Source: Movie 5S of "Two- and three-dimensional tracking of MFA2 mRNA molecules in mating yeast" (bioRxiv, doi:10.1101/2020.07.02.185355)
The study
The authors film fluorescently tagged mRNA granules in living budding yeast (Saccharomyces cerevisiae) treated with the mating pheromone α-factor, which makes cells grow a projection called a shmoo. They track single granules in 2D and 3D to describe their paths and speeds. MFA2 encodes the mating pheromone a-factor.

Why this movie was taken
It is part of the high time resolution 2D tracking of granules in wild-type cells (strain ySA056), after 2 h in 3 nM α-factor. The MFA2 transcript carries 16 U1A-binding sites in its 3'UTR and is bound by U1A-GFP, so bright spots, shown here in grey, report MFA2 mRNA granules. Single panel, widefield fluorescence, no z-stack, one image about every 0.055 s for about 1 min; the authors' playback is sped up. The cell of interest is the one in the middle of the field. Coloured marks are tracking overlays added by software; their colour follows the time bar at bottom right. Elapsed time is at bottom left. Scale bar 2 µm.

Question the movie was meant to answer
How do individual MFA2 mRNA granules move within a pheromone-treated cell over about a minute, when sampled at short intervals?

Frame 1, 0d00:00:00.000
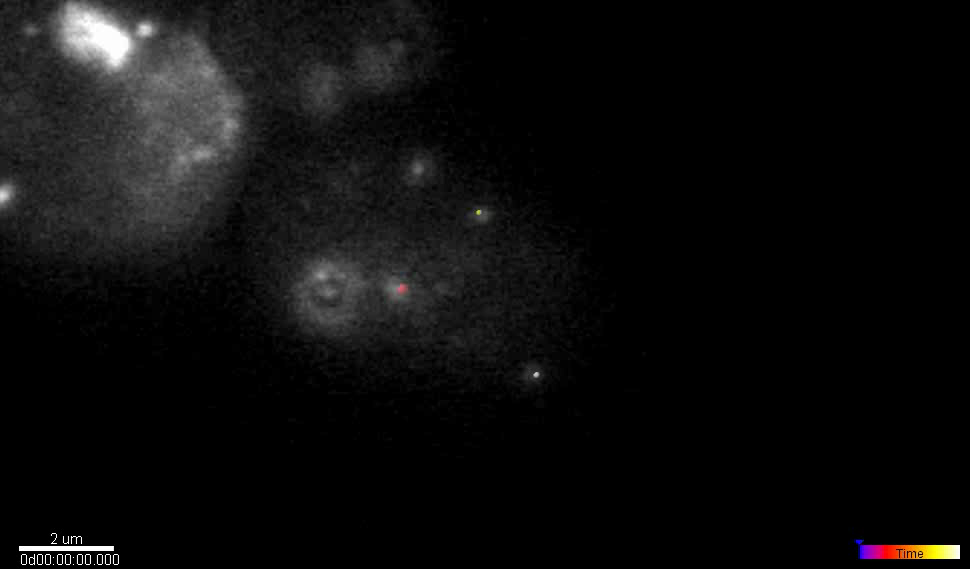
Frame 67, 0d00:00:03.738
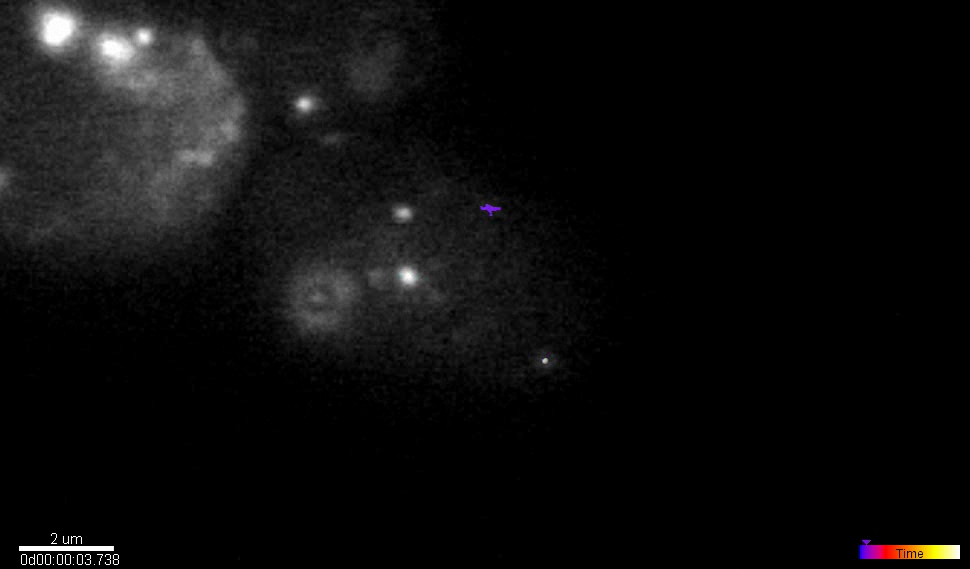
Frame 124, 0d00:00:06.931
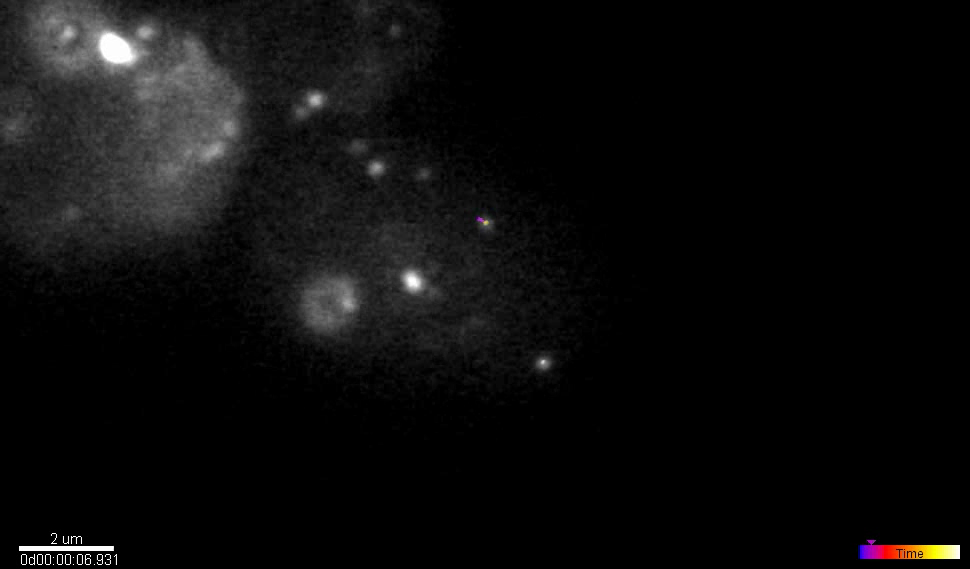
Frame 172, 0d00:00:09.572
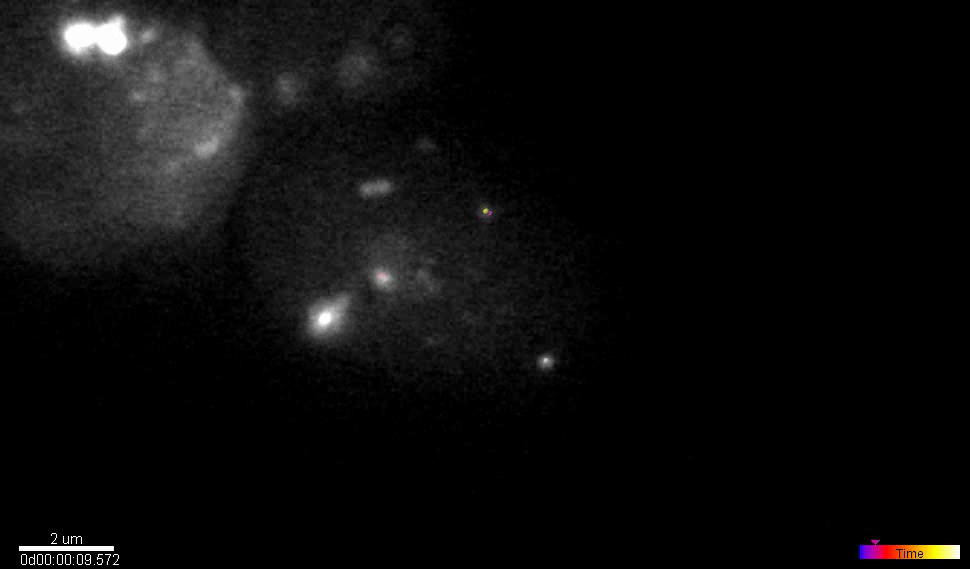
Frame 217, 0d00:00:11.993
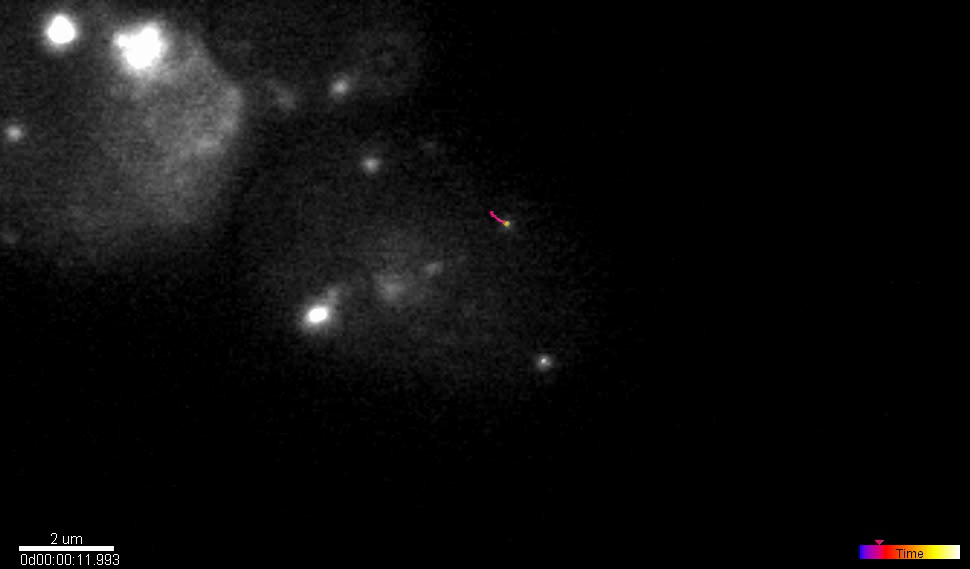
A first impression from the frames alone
MFA2 granules gather and converge at one end of the cell. Seen: the two edge granules are about 3.6 µm apart at the start and about 1.3 µm apart at the end, almost entirely because the upper one works its way along the margin while the lower one barely moves. Around 38.7 to 41 s a third, dim granule condenses from a blur and moves outward between them. The outer zone therefore goes from one granule to two or three. The notes report the 2.5 µm travel but not that it closes on the held granule. Inference: the pear-shaped end could be an early polarity site or shmoo tip that captures granules arriving by diffusion or short pulls. Chance remains possible, because so few granules are involved.

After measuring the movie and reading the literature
RNA granule moves toward another at cell tip
In one pheromone-treated yeast cell, a small RNA granule worked its way along the edge over a minute to about 1 micrometre from a granule already held at the narrow end, which the authors themselves report as transport to the mating tip, while a third granule came into view and left again.

In pheromone-treated yeast, MFA2 RNA is thought to be carried to the mating projection and stored there in a "mating body". The first reader saw two granules at one end of a cell closing from 3.6 to 1.3 µm, with a third appearing between them, and suggested capture at a polarity site.

What counts against the larger claim comes first. This is one cell and one approaching granule. No polarity marker, actin drug or matched control is available, so capture cannot be tested here. The third granule is not kept: it sharpens at 38-41 s, then blurs and lies further inward by about 43-45 s, and two sharp granules remain at the end. The approaching granule never docks and is backing off when the movie stops. Only 27 of 53 one-second steps shorten the distance.

The closing itself is real. Distance falls from 3.62 µm in the first frame to 0.87 µm at 54-57 s, then rises to 1.26 µm. The upper granule moves 2.41 µm net and the lower one 0.15 µm, so drift is not the cause. A large part comes in one step near 27-29 s. Identity across a defocus gap at 13.5-16.9 s is likely, not proven.

The paper already plots this. Fig. 5A and Fig. 6 use the upper granule as the example of translocation, and Fig. 5C shows the lower one as a vibrational granule at the tip. Fig. 9 and the published version (PMC7650813) propose that mating bodies grow from transported granules. All figures were viewed.

Directed or not is unsettled. Random walks at the measured short-lag diffusion travel as far in 7-14 % of unconfined runs and 4-7 % inside the cell outline. Ending this close to the lower granule happens in 1-2 %, but granule and target were picked after seeing the result. In the one myo4-delta cell filmed, a granule approaches the bright tip granule, from about 1.6 to 0.6 µm, and moves out to 0.9 µm. Fig. 8B calls it oscillatory. It starts near the tip, so it shows only that an approach of this kind can occur without Myo4. Sampled frames of the PGK1 movie show no such approach, but it was filmed too slowly to serve as a matched control.

A caution: at 41-43 s the tracking line jumps from the upper granule to the third and back. It probably explains the fastest burst in Fig. 5F (inference). The net movement is unaffected.

Verdict: approach confirmed and already reported; gathering not supported, capture untested.

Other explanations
1. Chance diffusion along a narrowing margin, selected because it travelled far. For: nulls of 4-14 % for distance, 27 of 53 steps toward. Against: 1-2 % for ending so close, superlinear MSD at long lags (weak, single track). About 0.45.
2. Motor-driven pulls along actin or ER (authors' view). For: the step near 27-29 s. Against: a similar approach to a tip granule in 1 of 1 myo4-delta cell and the authors' S1 Fig. (75 % vs 73 % localised in wild type and mutant) mean Myo4 need not be the cause. Myo2 untested. About 0.4.
3. Active capture and gathering at a polarity site. For: lower granule stays put. Against: no docking (minimum 0.87 µm), retreat at the end, third granule leaves. About 0.1.
4. Drift or rotation. Against: lower granule moves 0.15 µm net. Under 0.02.
5. A different granule after the 13.5-16.9 s gap: about 0.1; the later approach from 2.7 to about 1 µm stands without it.

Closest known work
PMC7650813 (opened with word search): published version of the source, Cells 2020. Same: granules take circuitous paths to the shmoo tip, oscillate after arrival, and mating bodies accumulate there. Left as new: only the pairwise distance, the transient third granule, a random-walk comparison and the overlay swap. PMC6504908 (not opened; abstract opening seen): She2p/She3p-dependent inheritance of translation-factor mRNA granules in yeast; related theme, no pheromone. The authors' earlier 2D paper on MFA2 (their ref. 27) did not appear in my searches and was not read.

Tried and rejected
Drift as the cause (lower granule as reference, field registration). Repeated frames: none identical in sequence. Bleaching: cell mean 20.6 to 18.6 of 255, too little to matter. Lasting rise in granule number: not supported. Directedness from step counts: no bias in sign (27 of 53). Confined random walk in three intensity-threshold outlines: still 4-7 % for distance and 1-2 % for final closeness; the tightest outline holds only 75 % of the real track. The tracker first failed in early frames and was restarted from checked positions. S7 outliers, where the brightest spot switched granule, were excluded. Not possible here: matched 2D PGK1 control (S2 is 3D), polarity marker, actin drug, more cells.

